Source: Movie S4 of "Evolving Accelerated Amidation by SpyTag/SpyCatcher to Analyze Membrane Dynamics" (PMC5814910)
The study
The authors engineer a peptide tag and protein partner (SpyTag002/SpyCatcher002) that form a spontaneous covalent bond, and use them to label an outer-membrane protein, an intimin fusion, on living E. coli and follow it over time.

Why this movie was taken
It is the bright-field companion to a fluorescence movie of cephalexin-treated cells. Live E. coli express intimin-SpyCatcher002 and were labeled with SpyTag002-mClover; cephalexin is a cephalosporin that acts on peptidoglycan at the division septum (the paper gives a 90 min treatment). This is a single grayscale panel showing cell outlines only; the mClover signal is not shown. It has 10 frames covering 45 min at 37 °C, so about 5 min apart if evenly spaced; no clock is printed. Scale bar 2 µm.

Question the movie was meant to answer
What happens to the size, shape, number and arrangement of the cells over the imaging period under this treatment?

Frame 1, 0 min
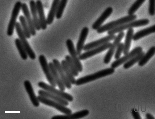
These are live E. coli, rods whose shape is held by a peptidoglycan wall lying between the inner and outer membranes. A growing cell inserts new wall along its sides and lengthens at nearly constant width. FtsZ then recruits the division machinery to midcell, where the transpeptidase PBP3 (FtsI) cross-links septal wall and the daughters separate. Cephalexin is known to bind PBP3 strongly, so growth can continue while septation fails, giving filaments that may eventually bulge and lyse (PMC7082316). The intimin-SpyCatcher002 fusion sits in the outer membrane, where covalently bound SpyTag002-mClover marks old surface; that label is not visible here, so this movie can report only growth, division and integrity.

These are the cephalexin-treated cells: the study's fluorescence movie that carries the label shows the same field. At the start the cells are intact, straight, smooth rods about 0.8 µm wide, and the well-outlined ones are roughly 3.5–5.5 µm long. The untreated cells of the same study start at only 2.0–2.3 µm with the same width, so these rods have probably already elongated without dividing during the drug treatment, although none is yet a long filament. They are dense against the medium, with no bulges or emptied ghosts, so their walls are still holding turgor. Many lie side by side in rafts, probably sisters or neighbours settled together, although some in the crowded groups overlap.

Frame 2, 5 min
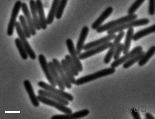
The cells stay intact and grow very little in these 5 minutes. The long, isolated rod beside the central raft extends by no more than 0.1 µm, about 1–2% and close to what can be resolved here, and the other well-outlined rods gain about as much. An E. coli doubling every 30 min would lengthen by about 12% in that time, or roughly 0.6 µm for this cell, so sidewall synthesis is slow. Untreated cells filmed in the same study gain only about 3% over their first 5 minutes, so the slowness probably comes from washing, labelling and mounting or the growth conditions more than from the drug.

The clearest change is in the crowded group, where one short rod swings toward its neighbour and most of the gap between them closes. Pushes from growing cells or settling under the mount could both move it, so this is weak evidence for growth.

No cell visibly constricts, separates, bulges or loses its dense contents, so envelopes still hold turgor. The lack of division does not yet demonstrate a PBP3 block, because untreated cells growing this slowly might not divide in 5 minutes either.

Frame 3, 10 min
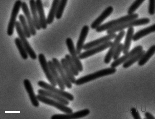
The cells are now elongating measurably, though still slowly. The isolated rod beside the central raft adds about another 0.1 µm, roughly 2–3%. Because its free pole advances in the same direction again, the small gain in the last interval was probably real growth. Several other rods, including the lone one on the raft's far side, also push a pole outward by about 0.1 µm while keeping their width. This fits new peptidoglycan entering the sidewall, at a pace that would take well over an hour to double length, perhaps because the cells are still recovering or under drug stress.

In the crowded group, gaps between some neighbours narrow and their outlines merge, so the rods are packing closer or overlapping more, probably pushed by growth, although settling could contribute.

No cell visibly constricts, separates, bulges or empties. Elongation without division fits a PBP3 block, but gains this small also fit untreated cells between divisions.

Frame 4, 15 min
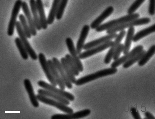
Elongation continues at the same slow pace. The isolated rod beside the central raft pushes its free pole out by about 0.1 µm (2%), and the far-side rod, the top rod of the lower raft and the upper long cell of the crowded group each gain about 0.1 µm or less at unchanged width. Sidewall synthesis is therefore active across the population but is not speeding up; at this rate doubling would take well over two hours.

The isolated rod, straight at the start, now bows slightly. Its free pole lies against a rod of the crowded group, so as it lengthens that neighbour probably deflects the pole and bends the cell, though drag on the surface could contribute.

The growing poles are also closing free space. The upright rod next to the crowded group and the lone rod beside it approach each other, and the lower pair under the upper raft nears the central raft.

No cell visibly pinches, splits, bulges or empties. Growth without septation is now more consistent across cells, but at this pace many untreated cells could also be between divisions, so a PBP3 block is not shown by this interval alone.

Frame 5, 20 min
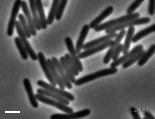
The cells keep adding sidewall and lengthening slowly, still without septating. The isolated rod beside the central raft gains roughly 0.1 µm (about 2%), shared between its two poles, and stays gently bowed. The upper long cell of the crowded group, the far-side rod and the lower-raft rods gain about 0.1–0.2 µm at constant width. A slight common shift of the field makes single-pole readings uncertain, but the lengths do increase.

Growth now brings separate cells together. The upright rod beside the crowded group meets the pole of the lone rod next to it, and the lower pair under the upper raft has almost reached the central raft's outermost rod. In the crowded group a small gap between several rods dims as poles grow into it or overlap. These contacts follow from poles advancing into free space, although settling could contribute.

No cell clearly constricts, separates, bulges or empties. Twenty minutes without division fits a PBP3 block, but at this growth rate untreated cells could still be between divisions.

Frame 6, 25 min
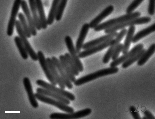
The rods are still building sidewall and lengthening without completing any division. The isolated rod beside the central raft extends its free pole by about 0.15 µm, while its raft-side pole hardly moves. The top rod of the lower raft gains roughly 0.2 µm, and the upper long cell 0.1–0.2 µm. In several cells opposite poles move apart, so this is elongation rather than a shift of the field. The isolated rod has grown about 10% in 25 minutes, a doubling time near three hours; other well-outlined rods have grown 10–17%, nearer two.

In the crowded group, the small gap where several rods meet closes further and a patch darker than any single rod there appears beside it. One rod's pole is probably riding over its neighbour, so that light passes through two cells, as lengthening rods run out of free space.

Width is unchanged, and no cell clearly pinches, bulges or empties, so sidewalls still hold turgor. By this time one of three untreated cells in the companion movie has folded into two halves at a septum, so a division would be visible at this resolution. The absence here fits a PBP3 block that spares elongation, but growth this slow could still hide cells between divisions.

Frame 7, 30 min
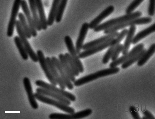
The cells continue to insert sidewall and lengthen, a little faster than before, and the lack of division is becoming more informative. The top rod of the lower raft and the upper long cell of the crowded group each push their poles apart by about 0.25 µm (4–5%), and the isolated rod gains about 0.2 µm. Together the well-outlined rods add nearly 4% in this interval, compared with about 2–3% in each earlier one, so sidewall synthesis has probably sped up modestly.

The lower pair under the upper raft pushes a pole out by about 0.2 µm and meets the central raft's outermost rod, joining the two groups. In the crowded group, a short rod's upper pole slides toward the upright neighbour, and the dark patch deepens where poles probably overlap.

The well-outlined rods are about 17% longer than at the start. If untreated, an unsynchronised population growing like this should have divided about one cell in six by now. No well-outlined cell clearly splits or pinches, which favours a PBP3 block over slow growth alone, although divisions hidden in the packed rafts cannot be excluded. Without bulges or ghosts, sidewalls still hold turgor.

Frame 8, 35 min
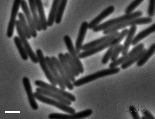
The cells continue to elongate without completing septation. The isolated rod beside the central raft, the upper long cell of the crowded group and the lone rod on the far side each gain about 0.2 µm with both poles moving apart, while the top rod of the lower raft gains about 0.1 µm, all at unchanged width. The population adds roughly 3% in these 5 minutes, a doubling time near two hours and faster than in the first 15 minutes. Sidewall synthesis may therefore be recovering from a lag after handling.

In the crowded group, the dark patch where poles probably overlap deepens further, and the open space beside the upright short rod shrinks as neighbouring rods grow into it, while the layout of the rafts barely changes.

The well-outlined rods have gained about 20% in 35 minutes, so an untreated, unsynchronised population should have divided about one cell in five. Seeing none in the well-outlined cells favours a PBP3 block, but modestly because so few are countable. No cell bulges or lyses; the paler raft interiors are probably a contrast effect of close packing.

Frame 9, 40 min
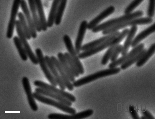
The rods continue to elongate at about 3% per 5 minutes without visible septation. The isolated rod beside the central raft gains about 0.15 µm (2–3%) through both poles. The upper long cell of the crowded group gains about 0.25 µm with its poles moving apart, and the lone rod on the far side gains roughly 0.2 µm. Width stays constant, so sidewall insertion is still active, and the somewhat faster pace of the last 10–15 minutes is holding.

The isolated rod is now a little over 6 µm long yet shows no clear midcell pinch. Untreated cells of the same study begin to pinch or split at only about 2.5–3 µm, so reaching twice that length undivided favours a PBP3 block more than slow growth alone. A fine septum without constriction could still go unresolved here.

The rafts keep their layout, but at the crowded group's edge free space goes on shrinking: the space beside the upright short rod narrows, and the isolated rod's free pole nears a second rod. No cell bulges or empties, so the sidewalls still hold turgor.

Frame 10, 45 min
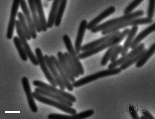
The cells end the movie still adding sidewall and lengthening without completing any visible division. The isolated rod beside the central raft gains about 0.2 µm (3%); its free pole, already lying along one rod of the crowded group, now reaches a second, and the cell bows slightly more. The top rod of the lower raft and the far-side lone rod gain about 0.15 µm as their poles move apart. At the crowded group's outer edge, two rods close the gap between their poles, so elongation is bringing neighbours into contact while the overall arrangement holds.

Over 45 minutes the isolated rod has grown roughly 20% at constant width, a doubling time near three hours, but it is the slowest of the well-outlined rods, which together gain about 28%. An untreated, unsynchronised population growing like that should have divided more than one cell in four, or about three of the ten or so well-outlined cells. In the untreated movie, where cells gain about 30–35%, one of three has split and another is deeply pinched by now. Seeing neither here supports a PBP3 block, though the counts are small.

No cell bulges or empties, so sidewalls still withstand turgor; any drug effect has stopped short of visible lysis.

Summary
E. coli lengthens by inserting peptidoglycan into its sidewall, and divides when PBP3 cross-links a new septum at midcell. Cephalexin binds PBP3 strongly, so treated cells elongate without splitting (PMC7082316). This is the treated sample: the labelled movie of cephalexin-treated cells shows the same field. At 0 min the well-outlined cells are intact rods, roughly 3.5–5.5 µm long, against 2.0–2.3 µm in the untreated movie, and many lie in flank-to-flank rafts. They elongate throughout at constant width, about 0.8 µm. The isolated rod beside the central raft grows from about 5.3 to 6.4 µm and the far-side lone rod from about 3.7 to 4.8 µm. Well-outlined cells gain roughly 20–35%, doubling in about 2–3 hours; the pace rises modestly, from about 0.4% per minute in the first 15 min to 0.6% after 25 min. Untreated cells gain a similar 30–35%, so the drug has spared elongation. From about 20 min, lengthening rods meet neighbours: poles touch, the upper and central rafts join by 30 min, and from 25 min a dark overlap patch deepens in the crowded group. No cell clearly divides, bulges or lyses, so sidewalls hold turgor.

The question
The cells get longer by roughly 20–35%, keep their width and rod shape, and largely keep their arrangement, with gaps closing and some overlap as poles advance; comparing 0, 25 and 45 min shows this best. No well-outlined cell visibly divides, although an untreated, unsynchronised population at this growth rate should have divided more than one cell in four. In the untreated movie, one of three cells splits and another pinches deeply, at only 2.5–3 µm, while treated rods pass 6 µm undivided. Together this supports a division block that leaves elongation intact. The evidence remains limited by three control cells, about ten clear treated cells and crowded rafts. Bright-field alone does not identify PBP3 as the target and reveals nothing about membrane movement.

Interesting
The isolated rod is straight at 0 min, bows between about 10 and 25 min, then largely holds that bend. Its advancing pole lies against a crowded-group rod from the start and probably is deflected by it. I am confident of the curve, less so of its cause. In filaments bent by flow, growing cells keep part of the bend while non-growing ones spring back (PMC3879274), so releasing this cell would separate elastic recoil from curvature built into the wall.

The rod at the lower edge has a midlength kink, facing a lower-raft rod's pole, from 0 to 45 min. The far-side rod likewise has a faint waist where a lower-raft pole abuts it. Either could be bending or a contact effect, or a septum stalled early; the kinked rod could also be two cells end to end. I cannot tell which. FtsZ fusions, a membrane dye and a fluorescent D-amino acid would distinguish them.

The rafts stay aligned flank to flank as their cells lengthen. Surface-displayed intimin fusion might promote adhesion, but settling or confinement under the mount is at least as likely; this is a guess. Imaging cells without the fusion, or with other surface proteins, at equal density would test it.

